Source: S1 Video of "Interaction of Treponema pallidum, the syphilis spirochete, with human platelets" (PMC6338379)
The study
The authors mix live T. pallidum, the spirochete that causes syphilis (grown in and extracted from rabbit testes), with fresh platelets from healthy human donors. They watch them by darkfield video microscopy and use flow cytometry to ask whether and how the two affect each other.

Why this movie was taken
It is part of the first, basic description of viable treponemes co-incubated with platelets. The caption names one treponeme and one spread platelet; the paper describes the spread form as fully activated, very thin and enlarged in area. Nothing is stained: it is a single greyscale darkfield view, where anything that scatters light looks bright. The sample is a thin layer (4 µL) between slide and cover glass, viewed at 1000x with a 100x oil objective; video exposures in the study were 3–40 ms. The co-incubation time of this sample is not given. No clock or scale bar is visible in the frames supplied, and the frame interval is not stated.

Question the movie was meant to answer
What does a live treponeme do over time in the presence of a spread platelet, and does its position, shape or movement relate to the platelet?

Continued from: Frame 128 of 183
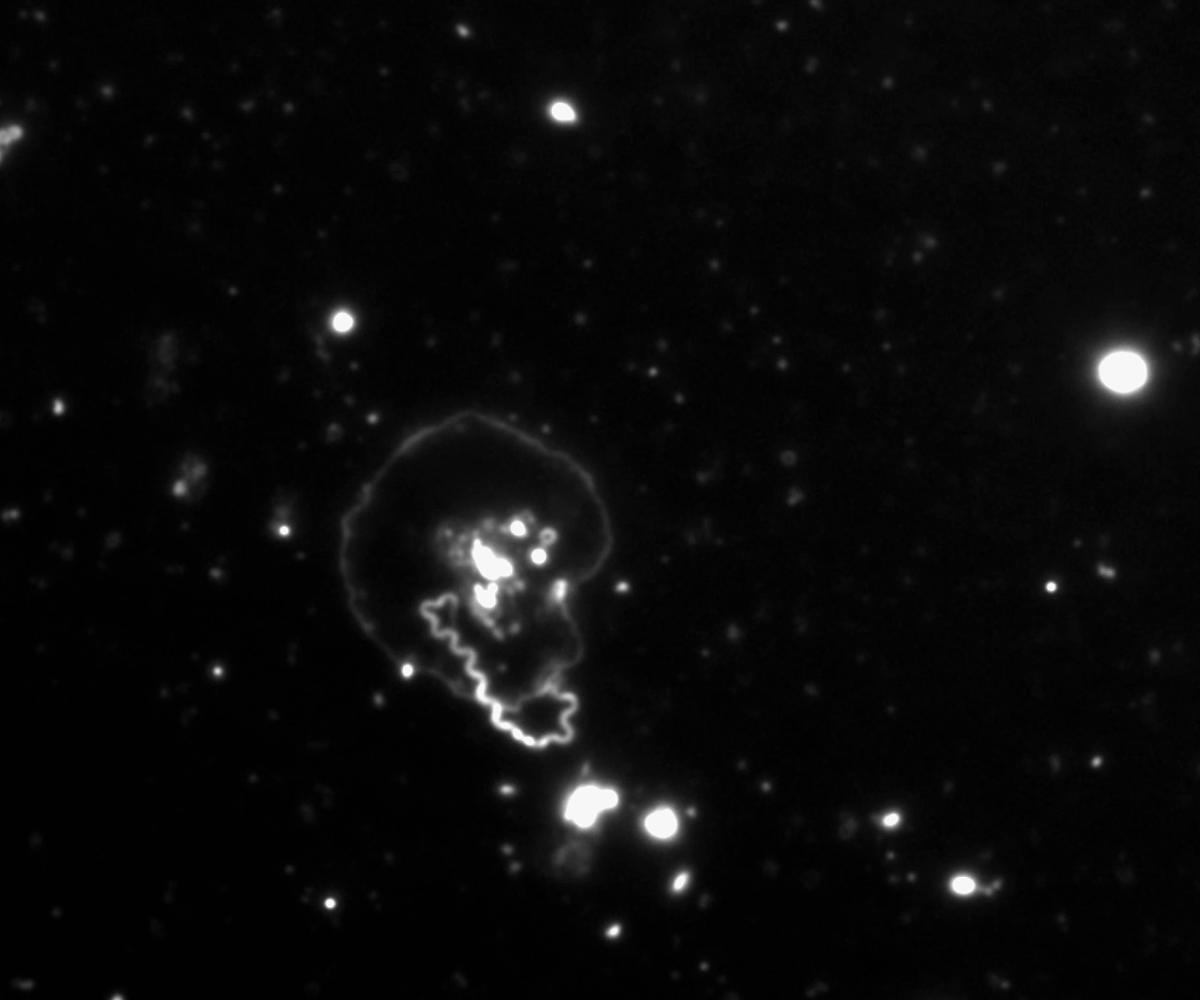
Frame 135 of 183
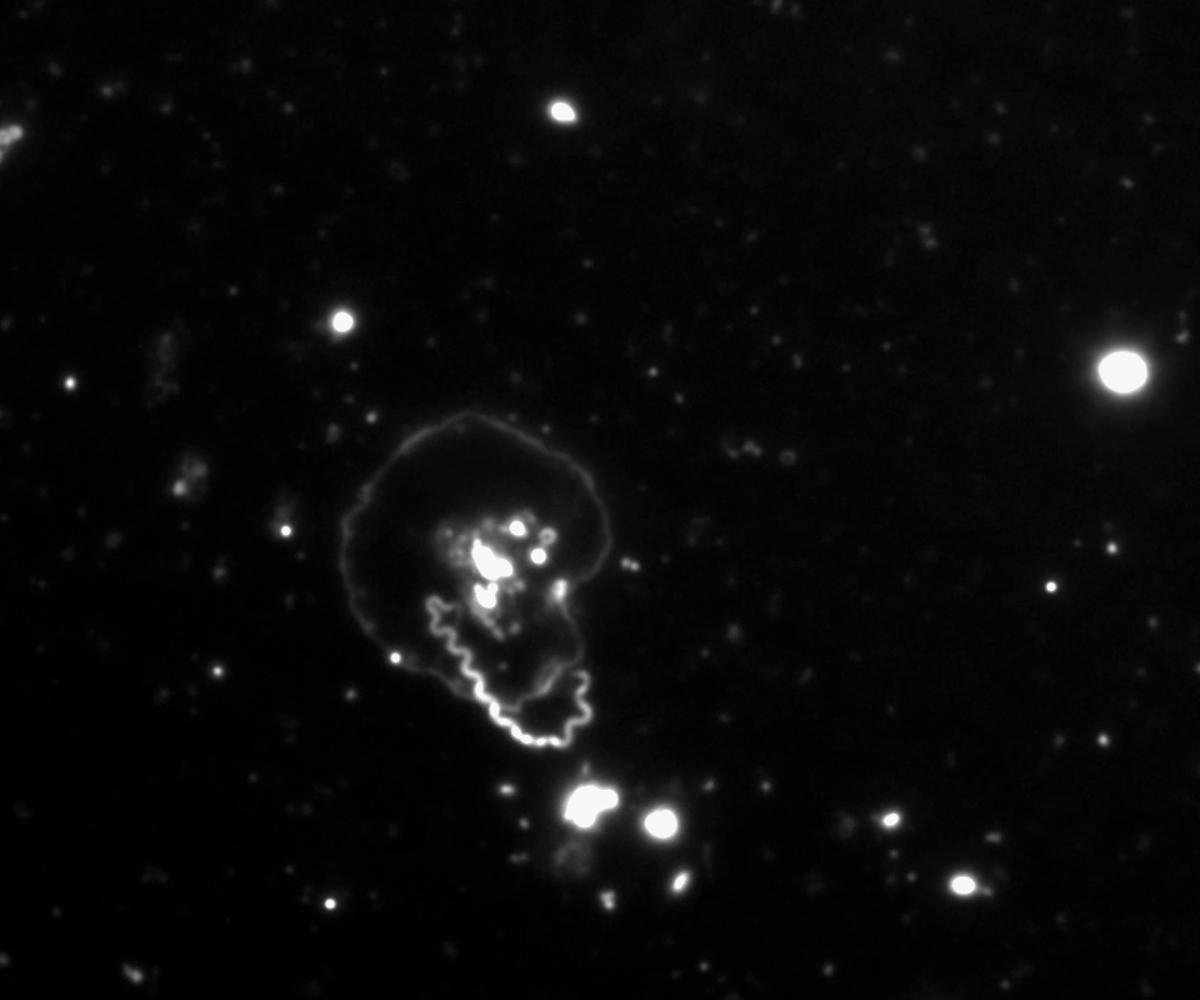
The treponeme frees its end from the platelet's margin a fourth time, and rolling of its body may have prepared the release. The end first stays folded against the edge while the lower stretch changes from shallow waves to a beaded, edge-on row that extends toward the tip. Late in the interval the end opens abruptly into a waved strand outside the margin. Rotating periplasmic flagella could have built up twist that broke a weak contact, though one such sequence does not prove cause, and elastic recoil or thermal motion could also flip the end.

With the end away, the thickened margin stands alone as a separate band, so it is largely platelet.

The star-shaped bends narrow as well, mostly before the release: their outer point shifts toward the granule-rich core, and the last bend now stands clear of the core's glare. From it the thin, tapering strand curves back toward the cell's own flank, and its tip stays close to where it lay before. The bends themselves are therefore not fixed; any hold probably lies at this tapered tip. The platelet's core and outline stay still, so it is not visibly driving the release.

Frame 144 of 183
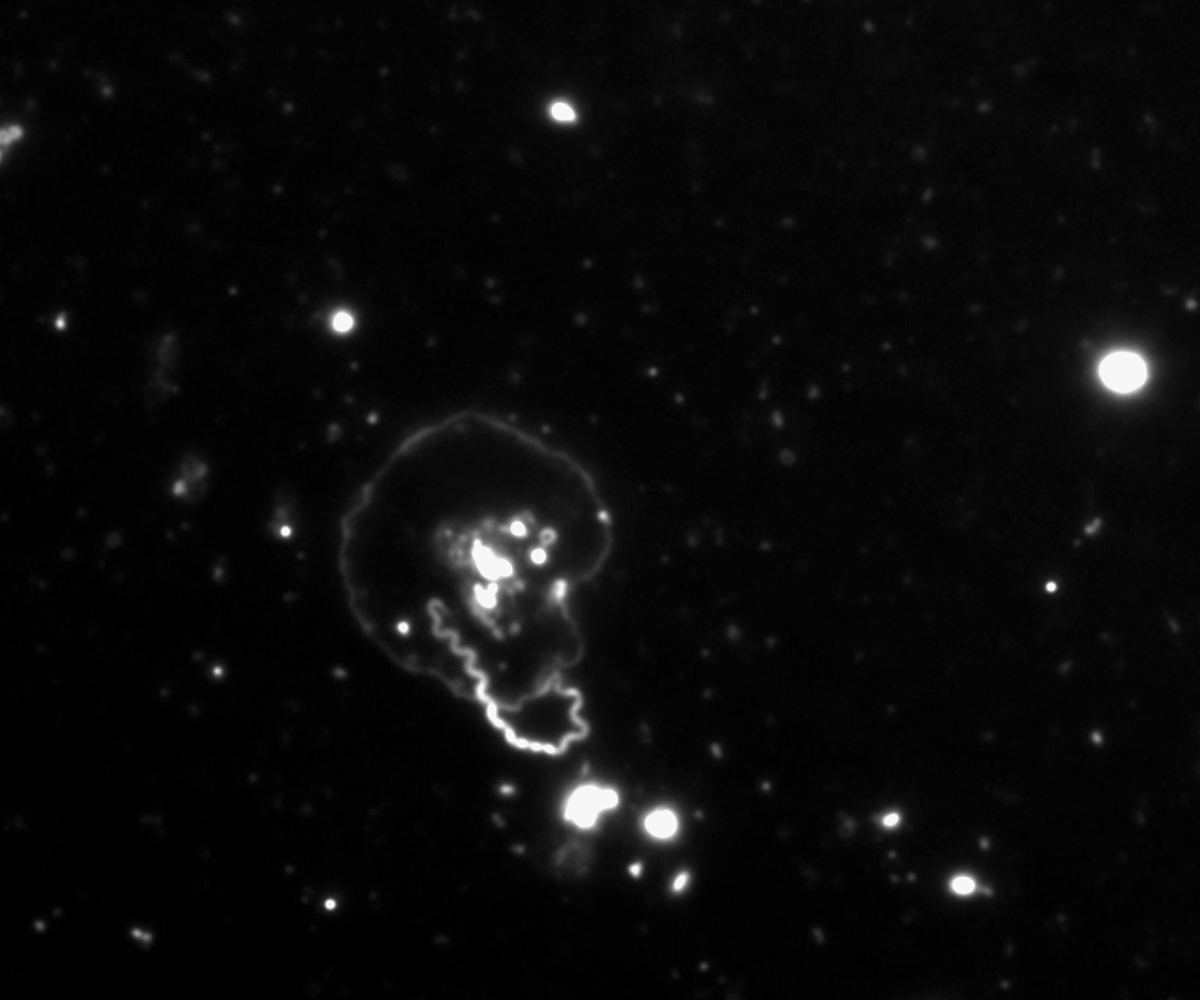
The treponeme ends its fourth excursion by folding its free end back onto the platelet's thickened margin. The end stays outside for most of the interval, its tip curling slightly inward, then swings in late; one intermediate view shows the old pose fading beside the new one. The body behind it bows a little farther outward but stays partly beaded, so this return needed no obvious roll back to broad waves. That weakens a fixed link between rolling and release or return. Flagellar bending, elastic recoil or thermal motion could all make the final flip.

Near the granule-rich core, the star-shaped bends collapse late into a slim hook, leaving a simple end in place of the loop. This supports reading the tapered strand as the cell's other end. Its tip fades as the hook forms, so a tilt out of focus may hide it, but the end does not move off, which fits a hold there by adhesion or a snag.

A small loose particle moves inward across the platelet's outline, showing that overlap alone does not prove attachment. The platelet's core and margin stay still, so it is not visibly pulling the bacterium back.

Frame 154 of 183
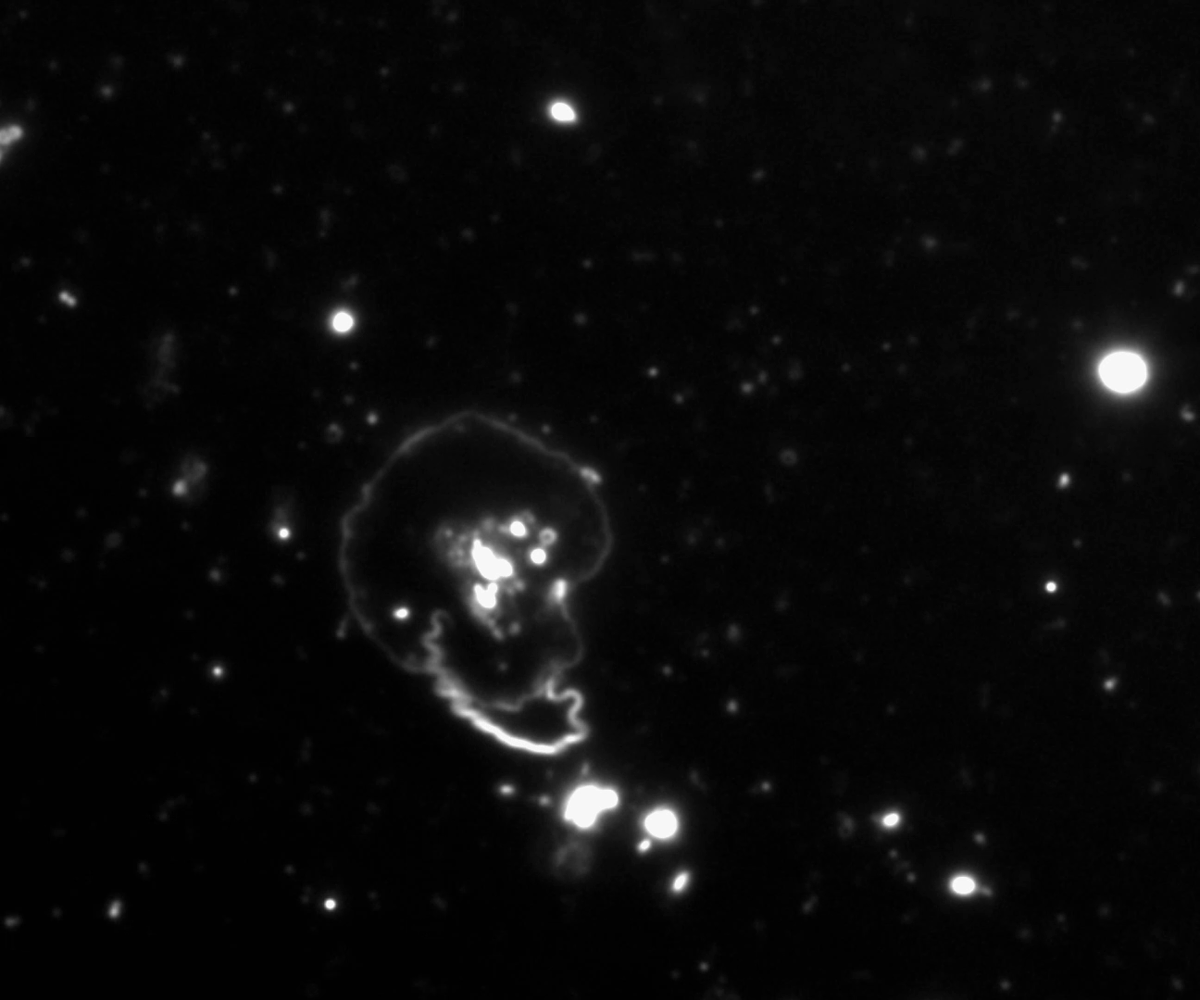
The treponeme abruptly swings its middle outward across the platelet's lower margin, while both ends remain near their previous places. The cell shifts little for most of the interval; then the strand crossing the lamella bows late into a broad arc. The sweep leaves the platelet's visible edge and core unmoved, so that stretch was not firmly bound to them. Periplasmic flagella may have rolled or bent the cell into this arc, with elastic recoil or thermal motion helping.

The beads along the arc merge into a smooth, intense line flanked by fainter strands. Movement during the exposure has probably smeared its waves, and the stretch could also be edge-on, so this does not show that the cell was pulled straight.

The hook near the granule-rich core opens because the body swings round to its other side; the tip itself still turns the same way and stays near its old place. This supports reading it as the cell's other end. If that end is held, the hold must let it pivot, as a small adhesion or loose snag would. The opposite end stays folded at the thickened margin, its zigzag easing into a wider hook.

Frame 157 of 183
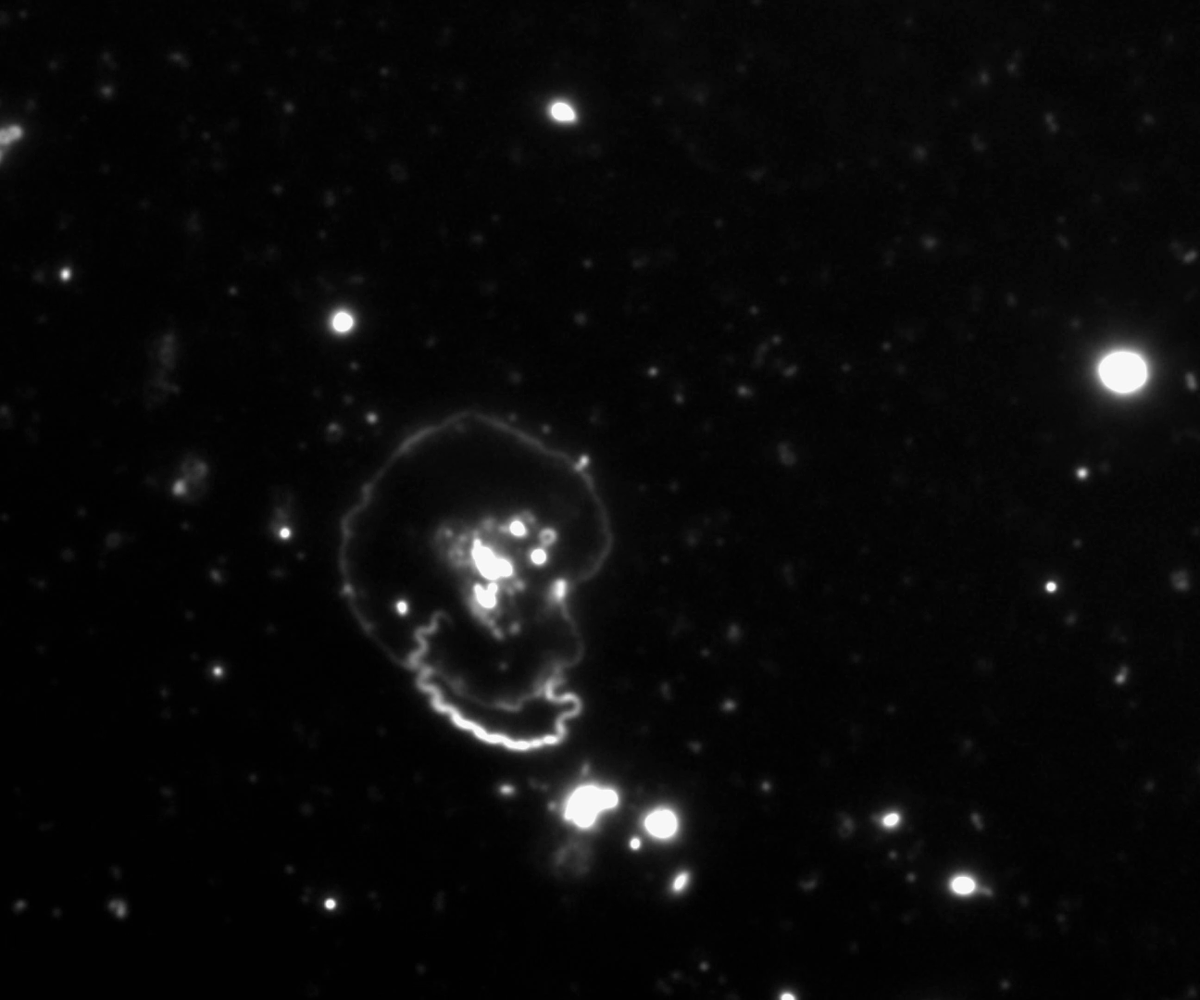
The treponeme completes its outward sweep, so most of its body now lies just outside the platelet while both ends stay over or against it. The strand leading from the core-side end swings outward to the margin and regains deep waves. Meanwhile the lowest part of the arc draws back slightly. The tip nearest the granule-rich core barely moves, which strengthens the case for a small, pivoting hold at that end, by adhesion or a snag.

Distinct beads and shallow waves return along the arc now that it has slowed. The smooth line in my last note was therefore probably the cell caught in motion, not a straightened cell. The waves fit a body still bent by periplasmic flagella, although recoil or thermal motion could have contributed to the sweep.

The platelet's lower margin now shows as a separate line inside the arc, unmoved, so the bacterium's middle left without visibly dragging the edge. The opposite end remains folded at the thickened margin, where its contact could still be weak or simply overlap.

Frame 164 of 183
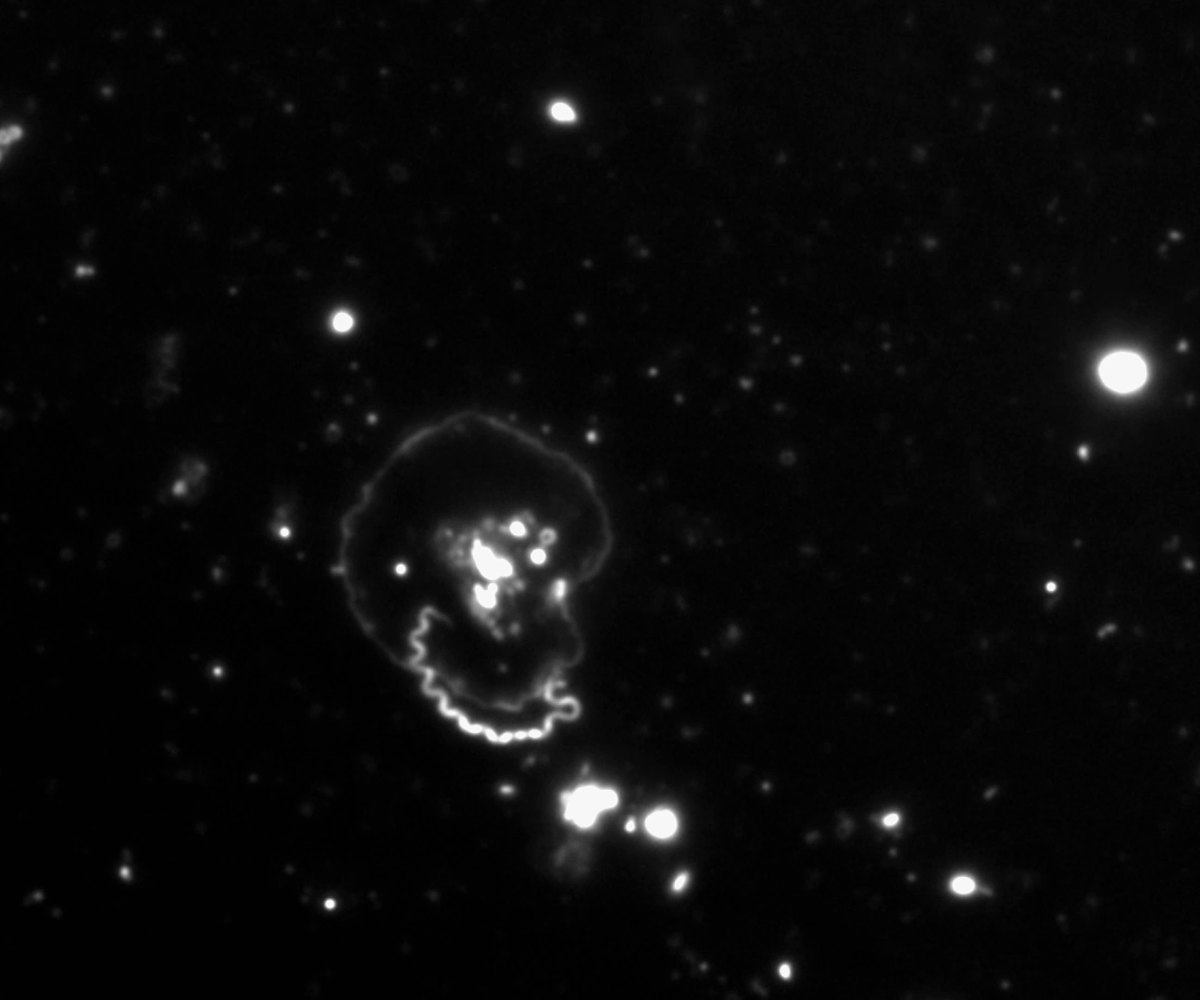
The treponeme draws its arc slightly back toward the platelet while deeper, more regular waves show along much of its body. The change is gradual, and the whole filament can now be followed almost from end to end. Periplasmic flagella have probably rolled or bent the cell so that more of its near-flat wave faces the viewer, although settling after the sweep, with less motion blur, could also sharpen the waves. The lowest stretch remains beaded, so the wave plane still seems to twist along the body.

Near the granule-rich core, the first bend shifts outward while the faint tip stays close to its earlier place. This again fits a small, pivoting hold. The opposite end curls into a clearer hook at the thickened margin but does not leave.

The platelet's core and lower edge stay still, and a gap still separates that edge from the bacterium's middle, so contact, if any, is limited to the ends and the crossing strand.

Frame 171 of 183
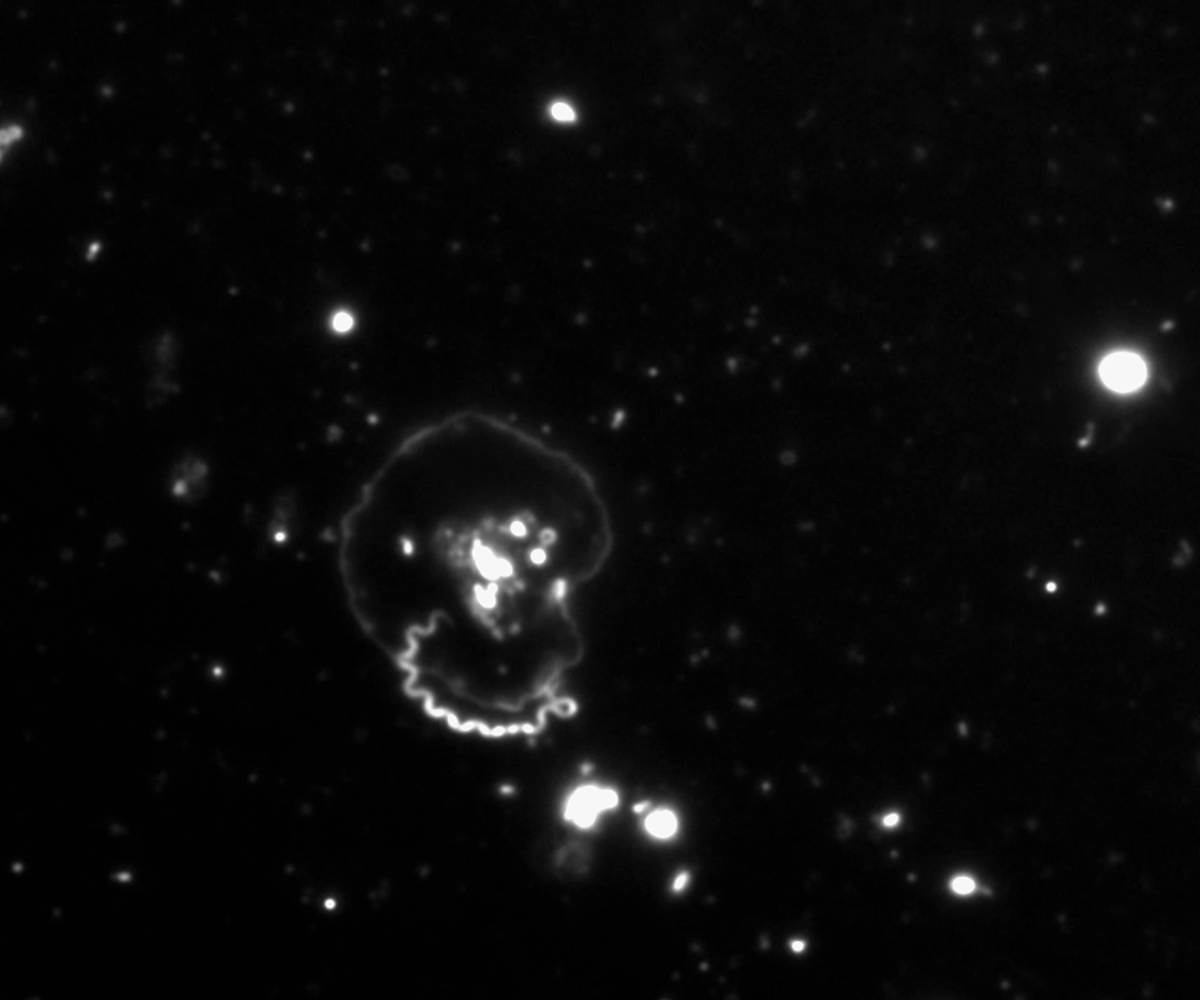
The treponeme pivots about its core-side end and coils its other end more tightly, with no progress away from the platelet. The cell hardly moves at first. The strand beyond the core-side tip then swings outward across the lamella, mostly late, while the faint tip stays almost in place. This again fits a small hold there that lets the cell turn, by adhesion or a snag.

At the thickened margin, the hook first narrows into a ring, then its small terminal curl becomes indistinct and the ring closes further. The end has probably uncurled across its own body or along the platelet's edge, though a tilt out of focus could also hide the curl. Broad waves now reach farther along the arc, shortening the beaded stretch, as expected if periplasmic flagella roll the cell; passive relaxation and thermal motion may contribute.

The platelet's core and margin do not follow, so nothing suggests it is drawing the bacterium in.

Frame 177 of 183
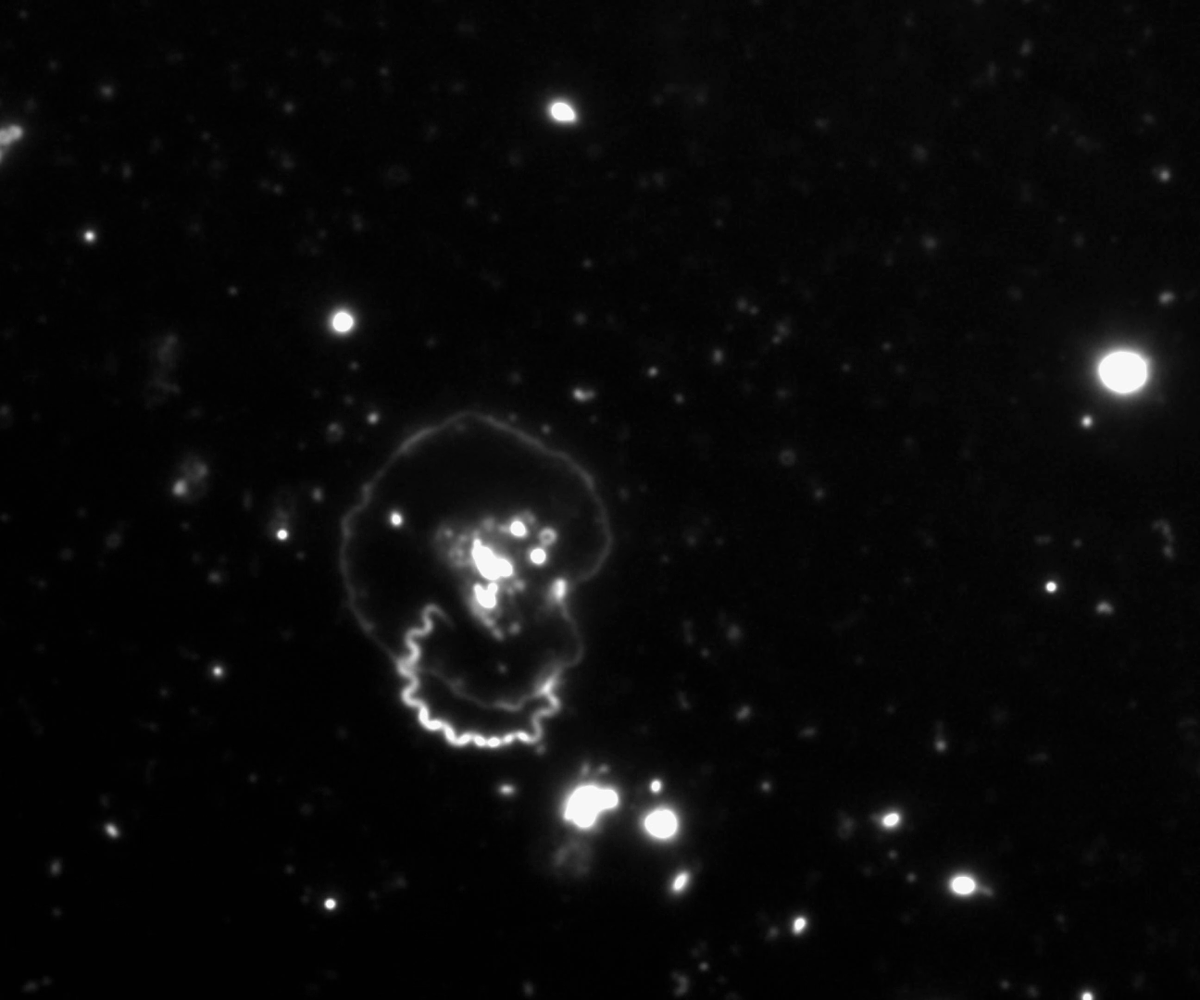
The treponeme opens the tight ring at its margin-side end and spreads the freed length into its body, while both ends keep their places. The ring gives way first, becoming a zigzag bend by mid-interval. The zigzag then lines up toward the platelet's thickened margin as the arc bows farther out, widening its gap from the lower edge. Flagellar bending probably drives this, though elastic recoil of so sharp a coil could also open it.

The strand still runs to the thickened margin after the ring is gone, so the ring was probably the cell crossing itself with its tip already at the edge. Staying there while the body shifts makes a weak contact more plausible, but the earlier releases argue against a firm bond.

At the other end, the first bend swings outward, away from the granule-rich core, so a longer stretch of tapered tip shows, and the strand behind it straightens. The faint tip barely moves, as a pivoting hold would allow. The lowest stretch stays beaded, so the twist in the wave plane persists. The platelet's core and edge do not follow.

